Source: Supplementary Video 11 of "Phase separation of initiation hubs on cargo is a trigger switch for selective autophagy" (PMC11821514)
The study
The authors ask how the physical properties of a cargo, and of the receptors bound to it, affect the start of selective autophagy. In budding yeast one cargo is the Ape1 complex; its receptor Atg19 recruits the scaffold protein Atg11. Vac8 is a protein of the vacuole membrane.

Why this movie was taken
It is one of twelve example time-lapses of Atg11 in live cells. Cells were in mid-log growth with 50 µM copper sulfate, which induces extra untagged Ape1 to enlarge the cargo. Green is GFP-Atg11. Magenta is most likely Vac8-mCherry, inferred from the legend; the frames carry no labels. The cells also express BFP-Ape1, but no separate cargo colour is evident, so the cargo may not be visible. Single small cropped view, 80 by 80 pixels, fluorescence microscopy at room temperature. Kymograph series were taken every 20 s, but the interval for this file is not confirmed, and no clock or scale is printed.

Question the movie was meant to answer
How does the GFP-Atg11 signal behave over time, in shape, size and position?

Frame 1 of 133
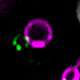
Budding yeast uses selective autophagy to deliver the aminopeptidase Ape1 to the vacuole. From other work, Ape1 assembles into a dense condensate whose surface is coated by the receptor Atg19. Atg19, once phosphorylated, binds Atg11, which gathers and activates the Atg1 kinase and brings in Atg9 vesicles, so that a membrane can grow over the cargo. Vac8 helps anchor this initiation machinery to the vacuole. Here extra Ape1 enlarges the cargo, giving Atg11 a surface broad enough to show whether it stays spread out, moves, or gathers into stable sites.

At the start, Atg11 is already concentrated into separate patches rather than an even coat. An arc and a bright punctum lie away from the vacuole, and another patch overlaps the Vac8-marked membrane, with a weaker extension beside it. Together they outline a dark, rounded space that is probably the unseen Ape1 complex, docked against the vacuole. The overlapping patch is where Atg11 could be engaging Vac8, though light microscopy cannot prove binding. Vac8 rings the vacuole and is strongest along one flattened side, perhaps a nucleus–vacuole junction, where Vac8 is known to bind Nvj1. One frame cannot show whether the patches are mobile, merging or fixed.

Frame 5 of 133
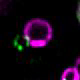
Atg11 keeps its separate domains on the cargo, and the one facing the vacuole now looks more continuous. The spot overlapping Vac8 and its once faint extension have joined into a curved band that hugs the dark space, as expected if Atg11 follows the Atg19-coated Ape1 surface where it is docked against the vacuole. The band brightens while the far-side arc dims, so Atg11 may be recruited there or slide in along the surface, perhaps retained by Vac8. A slight turn of the cargo bringing more of that face into focus would look the same, so this is not yet proof of growth.

On the far side, the bright punctum persists without merging with the neighbouring arc. Both shift slightly toward the vacuole while the docked band stays put, so the cargo may be tipping about its contact, or the clusters may be creeping along its surface. Atg11 is not rapidly evening out over the surface, which suggests that its patches hold together over this interval, although molecules could still exchange within them.

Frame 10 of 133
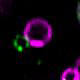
Atg11 now traces most of the cargo's edge, so its bright patches look like dense regions within a thinner coat. A faint line of GFP-Atg11 bridges the far-side arc and the vacuole-facing band, while the side between the punctum and that band stays nearly empty. This softens my earlier picture of fully separate domains: some Atg11 probably sits between them at low density, bound to Atg19 across the Ape1 surface. New recruitment, spreading from the patches, or a slight turn of the cargo could each have made it visible.

The punctum stays bright and nearly in place, so any spreading has not drained it. At the vacuole, Atg11 still overlaps Vac8, but the overlap is less intense and stretches further along the membrane. The cargo may be lying more closely against the vacuole there, or the contact may simply be seen at a different angle. Atg11 has not gathered into a single site.

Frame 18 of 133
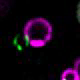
Atg11 first comes close to encircling the cargo, then splits again into a vacuole-facing band and the far-side arc and punctum. In the first of two image steps, the bridge from the arc persists but thins, and the punctum sends a faint link across the previously empty side to the lower end of the band, so that a thin coat briefly closes the ring. The Vac8-overlapping part of the band brightens at the same time. In the second step both links vanish, and the band becomes a straighter, more continuous rod along the vacuole. This argues against steady spreading.

Atg11 from the sparse regions may have joined the denser patches, where multivalent binding to Atg19, and perhaps to Vac8 at the contact, would hold it longer. It could instead have unbound, or the cargo may have tilted so that the links left focus. The punctum has stretched and shifted slightly toward the vacuole but has not merged with the band, so Atg11 keeps distinct domains whose shapes can change.

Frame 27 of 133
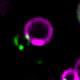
Atg11 is becoming more concentrated within its domains, most clearly at the vacuole contact. The rod has shortened into a compact, bright spot over the Vac8-marked membrane, while its tail toward the strongly Vac8-marked flat side thins progressively. Atg11 probably slides along the Atg19-coated Ape1 surface and is retained where it can also engage Vac8. Unbinding from the tail with fresh recruitment at the spot, or a tilt of the cargo, could look the same.

The far-side punctum has also rounded up without Vac8 nearby, so clustering does not seem to require the vacuole. Rounding would fit a mobile, self-associating Atg11 cluster, though an end-on view is possible. The adjacent arc persists, so the domains tighten separately rather than merge into one site.

A faint, diffuse GFP-Atg11 spot away from the cargo has become visible again, close to where one was brightest around frame 10. It is perhaps a separate assembly drifting in and out of focus; nothing shows that it left this cargo.

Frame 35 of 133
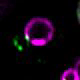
Atg11 on the far side of the cargo is drawing its two domains closer together, while its spot at the vacuole holds. The smooth arc loses signal at the end far from the punctum and condenses into a bead next to it. The punctum loses its round outline and stretches toward the bead, leaving a thin, dimmer neck between them. Mobile Atg11, tethered to Atg19 and binding itself, could coarsen this way, with small clusters gathering into larger ones. A slight roll of the cargo could also bring the two into line. This weakens my view that the domains tighten separately, though they have not clearly fused.

At the contact, Atg11 stays compact over Vac8 and keeps a thin tail, so its loss there has not continued to completion. The dark space keeps about the same width, suggesting that the cargo remains docked. The faint separate GFP-Atg11 spot has dimmed, consistent with an assembly leaving focus or dispersing.

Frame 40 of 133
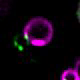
Atg11 is now distributed more unevenly on the far side of the cargo: the punctum brightens and rounds up while the neighbouring bead thins and dims. A thin neck still joins them, and a faint arc trails from the bead's other end. This fits coarsening, in which the larger cluster gains Atg11 at the smaller one's expense, by molecules sliding along the Atg19-coated surface or exchanging through the cytosol. Separate recruitment and loss, or a small change in focus, could look the same. The clusters have not fused, so if Atg11 is moving between them, they need not merge bodily.

At the vacuole, Atg11 keeps its spot and its tail becomes slightly clearer, so the contact domain is no longer tightening. Its overlap with Vac8 looks weaker, but Vac8 also dims around much of the vacuole, which points to focus or bleaching rather than detachment. The cargo's width and position barely change, so it probably remains docked.

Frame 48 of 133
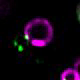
Atg11 is concentrating into fewer, more compact clusters on the cargo. On the far side, the neck between bead and punctum is lost first, then the trailing arc fades, leaving a short bead beside a slightly larger, brighter punctum. The bead shrinks in length rather than in peak brightness, so it is the sparse coat that empties. This extends the coarsening seen earlier. With the neck gone, any transfer between them would have to pass through a coat too thin to detect or through the cytosol. A slight roll of the cargo could also hide the arc, though it would less readily explain the punctum's growth.

At the vacuole, the Atg11 spot briefly broadens toward the cargo, then becomes compact and bright while its tail thins, so my view that this domain had stopped tightening was premature. It still overlaps Vac8, supporting continued docking. Atg11 now occupies two dominant sites on opposite sides of the cargo, with the bead as a weaker third. They have not converged, perhaps because each holds its Atg11 through many weak bonds to Atg19 and, at the contact, to Vac8.

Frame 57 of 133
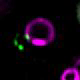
Atg11 on the far side of the cargo stops concentrating into the punctum and partly redistributes. In the first of two image steps, the trailing arc returns beside the bead while the punctum loses some signal. In the second, the arc thins again, the bead lengthens and brightens a little, and the punctum regains most of its loss and almost touches the bead. One-way coarsening, which I favoured earlier, therefore looks too simple: Atg11 probably moves both ways between dense clusters and a thinner coat on Atg19, or exchanges with the cytosol. A slight roll of the cargo could also reveal the arc and close the gap. The two clusters remain distinguishable, so fusion is not established.

At the vacuole, the contact spot first brightens as its tail separates into a faint speck, then dims as the speck disappears, leaving only a short extension from the main spot. Its Atg11 may be drawing in and then unbinding or spreading along the contact, though a focus change is possible. The spot's continued overlap with Vac8 supports a docked cargo, even as Atg11 rearranges around it.

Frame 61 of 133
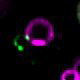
Atg11 is spreading back into a thin coat on part of the cargo while its dense clusters persist. In a single image step, the trailing arc lengthens and curls along the cargo's edge toward the vacuole contact, partly restoring the bridge seen around frame 10 at less than half its earlier brightness. Its return on the same side suggests that this stretch of Atg19-coated surface repeatedly gains and loses Atg11. The bead keeps its peak brightness and the punctum is slightly brighter and touches the bead, so neither far-side cluster has visibly paid for the coat. The contact has lost roughly a tenth of its signal, so Atg11 could have come from there or from the cytosol. A slight roll could also bring this stretch into focus.

At the vacuole, Atg11 tightens again into a compact spot over Vac8 and loses most of its short extension, apart from a faint speck where its tail had been. The contact itself lasts, consistent with a docked cargo. The side between this spot and the punctum remains nearly empty, so Atg11 is still far from an even coat.

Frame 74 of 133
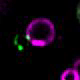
Atg11 again fails to complete its coat: the faint bridge curling toward the vacuole contact survives the first of three image steps, then disappears. In the second step the remaining arc gathers into a small patch above the bead, while bead and punctum run together into one continuous band, and the punctum sends a short extension toward the vacuole. In the third, bead and punctum part again, the punctum becomes compact, and patch and bead join into a thin, fairly straight strip. Atg11 may have drawn back from the bridge and moved through the brief bead-punctum link along the Atg19-coated surface, or unbound and rebound; a slight roll of the cargo could also hide the bridge. Neither side holds a stable link to the contact.

At the vacuole, Atg11 dims, then recovers part of its signal as it elongates along the Vac8 membrane with strong overlap, then shortens, and a faint tail returns. The domain changes shape while staying in place, supporting sustained docking.

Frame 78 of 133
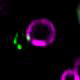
Atg11 is regathering within the far-side strip: the end next to the punctum becomes a dense, bright bead, while the other end tapers into a faint arc. The punctum becomes slightly smaller at the same time, so Atg11 may be passing from it to the bead along the Atg19-coated surface or through the cytosol. Independent binding and loss, or a change in focus, would look similar. A dark gap still separates the two clusters. This again fits reversible exchange between clusters better than one-way growth of the punctum.

At the vacuole, Atg11 loses its faint tail and aligns more closely with the Vac8-marked membrane, where strong overlap supports continued docking. A barely detectable speck on the side of the former bridge hints at sparse Atg11 there, but is too weak to show that the coat is re-forming. Both far-side clusters shift slightly outward, and the punctum also moves toward the arc's side, while the contact spot edges the opposite way. A slight roll of the docked cargo could therefore explain part of the change.

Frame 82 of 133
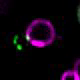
Atg11 on the far side of the cargo reverses its latest gathering. In a single step between images, the dense bead beside the punctum dims, and its signal becomes more even along the strip. The strip's tapered tip thickens, pulls in slightly and curls toward the vacuole, as though following the cargo's rounded edge. The punctum becomes a little broader and more oval. Atg11 may be sliding back along the Atg19-coated surface, with some perhaps returning to the punctum. Exchange with the cytosol or a slight roll of the cargo could look the same. A narrow dark gap still separates bead and punctum, so this again favours reversible rearrangement over fusion.

At the vacuole, Atg11 becomes slightly more compact and overlaps Vac8 more strongly, which supports continued docking. A very faint speck lies where its tail used to be, too weak to show the tail returning. The Vac8 ring also changes outline slightly, so vacuole movement or focus may contribute to the closer overlap.

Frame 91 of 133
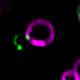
Atg11 on the far side of the cargo shifts its balance back toward the punctum. In the first of two image steps, the strip stretches slightly along the cargo's edge and its near end almost closes the gap to the punctum. In the second, the strip thins and dims along its length while the punctum's core becomes brighter and more compact. Atg11 may be sliding from the sparse coat into the dense cluster across the Atg19-coated surface, or reaching it through the cytosol. General bleaching would not explain the brighter punctum, but a slight roll or focus change could favour one domain over the other. The strip survives as a faint arc, so the clusters have not fused into one.

At the vacuole, the Atg11 spot first elongates along the Vac8 membrane, with only a faint trace of its former tail, then becomes shorter, rounder and dimmer. It still overlaps Vac8, so its lower brightness does not indicate undocking. The contact keeps its place while its Atg11 rearranges.

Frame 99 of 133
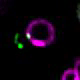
Atg11 becomes more concentrated at all three cargo domains, so this time no domain visibly gains at another's expense. In the first image step, the vacuole contact recovers from its earlier dimming while the far side changes little. In the second, the contact tightens into a bright, narrow streak along the Vac8-marked membrane, the punctum becomes broader and brighter, and the strip brightens and bends slightly toward the vacuole. Fresh Atg11 may be binding Atg19 from the cytosol, adding to the exchange between domains I favoured earlier. The cargo moving into better focus could look the same; the Vac8 ring does not brighten overall, but that cannot rule it out.

All three domains also make a small shift in the same direction and keep their spacing, as expected if they ride on one cargo. The contact moves with them yet still overlaps Vac8 strongly, so the cargo probably remains docked. The bridge stays absent, and strip and punctum, though nearly touching, remain distinct.

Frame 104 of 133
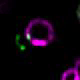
Atg11 in the punctum loses density, reversing the gain I described at frame 99, as a thin link to the strip comes into view. In a single image step, the punctum shrinks and loses almost a third of its signal, while the strip's far end thickens and its near end fades into a faint neck curving to the punctum. The strip gains nothing overall, so the lost Atg11 has not simply spread into it. It may have unbound, or a tilt may have carried part of the punctum out of focus; the contact spot dims only slightly, so a loss of focus would have to be strongest on the far side. A focus effect now looks more plausible for the earlier joint brightening too.

The punctum also moves along the cargo's edge into the previously empty side, farther than the strip or contact, and both far-side domains come slightly closer to the vacuole. Sliding of the whole cluster could do this, as could a tilt of the cargo; a simple in-plane turn fits poorly, because the contact does not move round with it. At the vacuole, Atg11 still overlaps Vac8, consistent with continued docking.

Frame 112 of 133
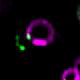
Atg11 recovers across the whole cargo, most strongly in the punctum, which keeps its link to the strip. In the first of two image steps, the punctum changes little in brightness, the strip dims and the neck beside it becomes easier to follow. In the second, the punctum brightens by about a quarter and broadens toward the neck. The vacuole contact brightens too, and the strip recovers a little, mainly at its punctum end. Because no domain visibly pays for the others' gain, transfer along the Atg19-coated surface cannot explain the recovery alone. The cargo returning to better focus after the dip at frame 104 is the simplest reading, with recruitment from the cytosol as the alternative. Some sliding along the visible neck may still shift signal within the strip.

The punctum also moves slightly back toward the strip, then stays near there, so its displacement at frame 104 was probably a wobble of the cluster or cargo rather than the start of sustained travel.

At the vacuole, the brighter Atg11 spot stays compact. Its overlap with Vac8 looks somewhat weaker, but it stays at the membrane's edge, so the cargo probably remains docked.

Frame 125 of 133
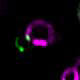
Atg11 in the punctum gathers and then spreads again, and its link to the strip proves temporary. In the first of three image steps, the punctum rounds up and enlarges while the neck fades almost to a gap and the strip becomes a thin, dim curve. In the second, the strip's far end brightens while the punctum stays compact. In the third, the punctum shrinks and stretches into a restored neck, and the strip evens out into a smooth arc. The link I said was kept at frame 112 is therefore better seen as making and breaking, as expected if weakly held Atg11 moves between dense clusters and a sparse coat on Atg19. A slight roll of the cargo could also open and close it.

At the vacuole, Atg11 brightens and elongates, dims, then forms a bright, slanted streak. It overlaps Vac8 throughout, so the cargo probably remains docked. The contact brightens as the punctum shrinks in the last step, so general bleaching or uniform defocus cannot explain both.

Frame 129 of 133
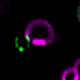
Atg11 spreads out of the vacuole contact along the cargo's edge while it gathers again on the far side. In a single image step, the bright streak over Vac8 dims and thins, and a faint tail reappears from its cargo-facing end. The tail runs past the flat Vac8-rich side into the usually empty stretch facing the punctum, but stops short of it. Atg11 probably slides from the contact onto the Atg19-coated Ape1 surface, where it is held more sparsely. Fresh binding there, or a slight roll of the cargo, could look the same.

On the far side, the punctum becomes rounder and the neck shrinks almost to a gap, while the strip brightens and straightens. Atg11 in the neck may have drawn into both neighbours, again fitting a link that makes and breaks. The contact still overlaps Vac8 and the domains keep their spacing, so the cargo probably remains docked, with its Atg11 neither an even coat nor a single site.

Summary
Selective autophagy begins on this enlarged Ape1 cargo when, as other work shows, Atg19 on its surface recruits Atg11, which gathers Atg1 kinase and Atg9 vesicles. Vac8 helps anchor this machinery to the vacuole. The 133 frames hold only 31 separate images, each shown for about four frames. With no clock or confirmed interval, frame numbers must serve as times.

Atg11 starts in patches around the unseen, probably docked cargo (frame 1). A thin coat bridges one side around frame 10, closes faintly into an almost complete ring at frames 14–17, and is gone by frame 18. It partly returns on one side at frame 61 and is gone again by frame 70. Meanwhile, Atg11 gathers into a far-side punctum and a spot overlapping Vac8 (frames 27–48). Afterwards the punctum and neighbouring strip repeatedly gain, lose and reconnect signal (frames 57–129). The contact spot shortens, stretches and regrows a tail at frame 129, when the tail gains about as much as the spot loses, yet it stays at the vacuole.

Atg11 probably alternates between dense clusters and a sparse coat, by sliding or cytosolic exchange. Cargo roll or focus could explain part of this, most clearly the joint dimming and recovery at frames 104–112. Total GFP-Atg11 falls by about a quarter, while the Vac8 signal also fades, so the slow decline is probably bleaching. The frames show no cargo entering the vacuole.

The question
The movie answers this partly. GFP-Atg11 forms neither a stable even coat nor a single fixed site. Its domains persist in roughly the same places, while their shapes, sizes and links change. Frames 1, 35, 61, 99 and 129 show this well: the vacuole spot and far-side punctum recur in each, while the arc changes from curved patch to bead, curling coat and strip. Frames 10, 15, 18, 61 and 70 show the thin coat appearing and disappearing; frames 65, 70 and 74 show bead and punctum joining and parting. Rearrangement of the signal is clear. Diffusion, exchange and true fusion are not, because the cargo is unseen, the view is a single small crop, and rolling cannot be excluded.

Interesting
First, the punctum persists opposite the vacuole without nearby Vac8. Other work from these researchers reports that Atg11 clusters around Ape1 carry Atg1 and Atg9, that Atg8 appears only at the vacuole-bound one before autophagy is induced, and that the clusters move toward the vacuole and merge on induction [PMC12674472]. The punctum is therefore probably such an initiation hub, waiting in a growing cell, but this movie does not show its partners. A second example cell from the study also keeps a far-side spot opposite a vacuole-facing crescent. Following this punctum through starvation, with Atg1 and Atg8 marked, would test it.

Second, the stretch between the punctum and the contact's tail stays nearly empty except for the faint link at frames 14–17, whereas the opposite bridge recurs. Atg19 may be unevenly distributed or phosphorylated, or the cargo may be tilted. Confidence is low to moderate. Volumetric imaging of Ape1, Atg19 and Atg11 would separate these, and bleaching one domain would test exchange.

Third, the contact stays beside the flat, Vac8-rich side, possibly a nucleus–vacuole junction. Docking there could be favoured, but one cell cannot exclude chance. Mapping contacts in many cells with a nuclear marker, with and without Nvj1, would test it.

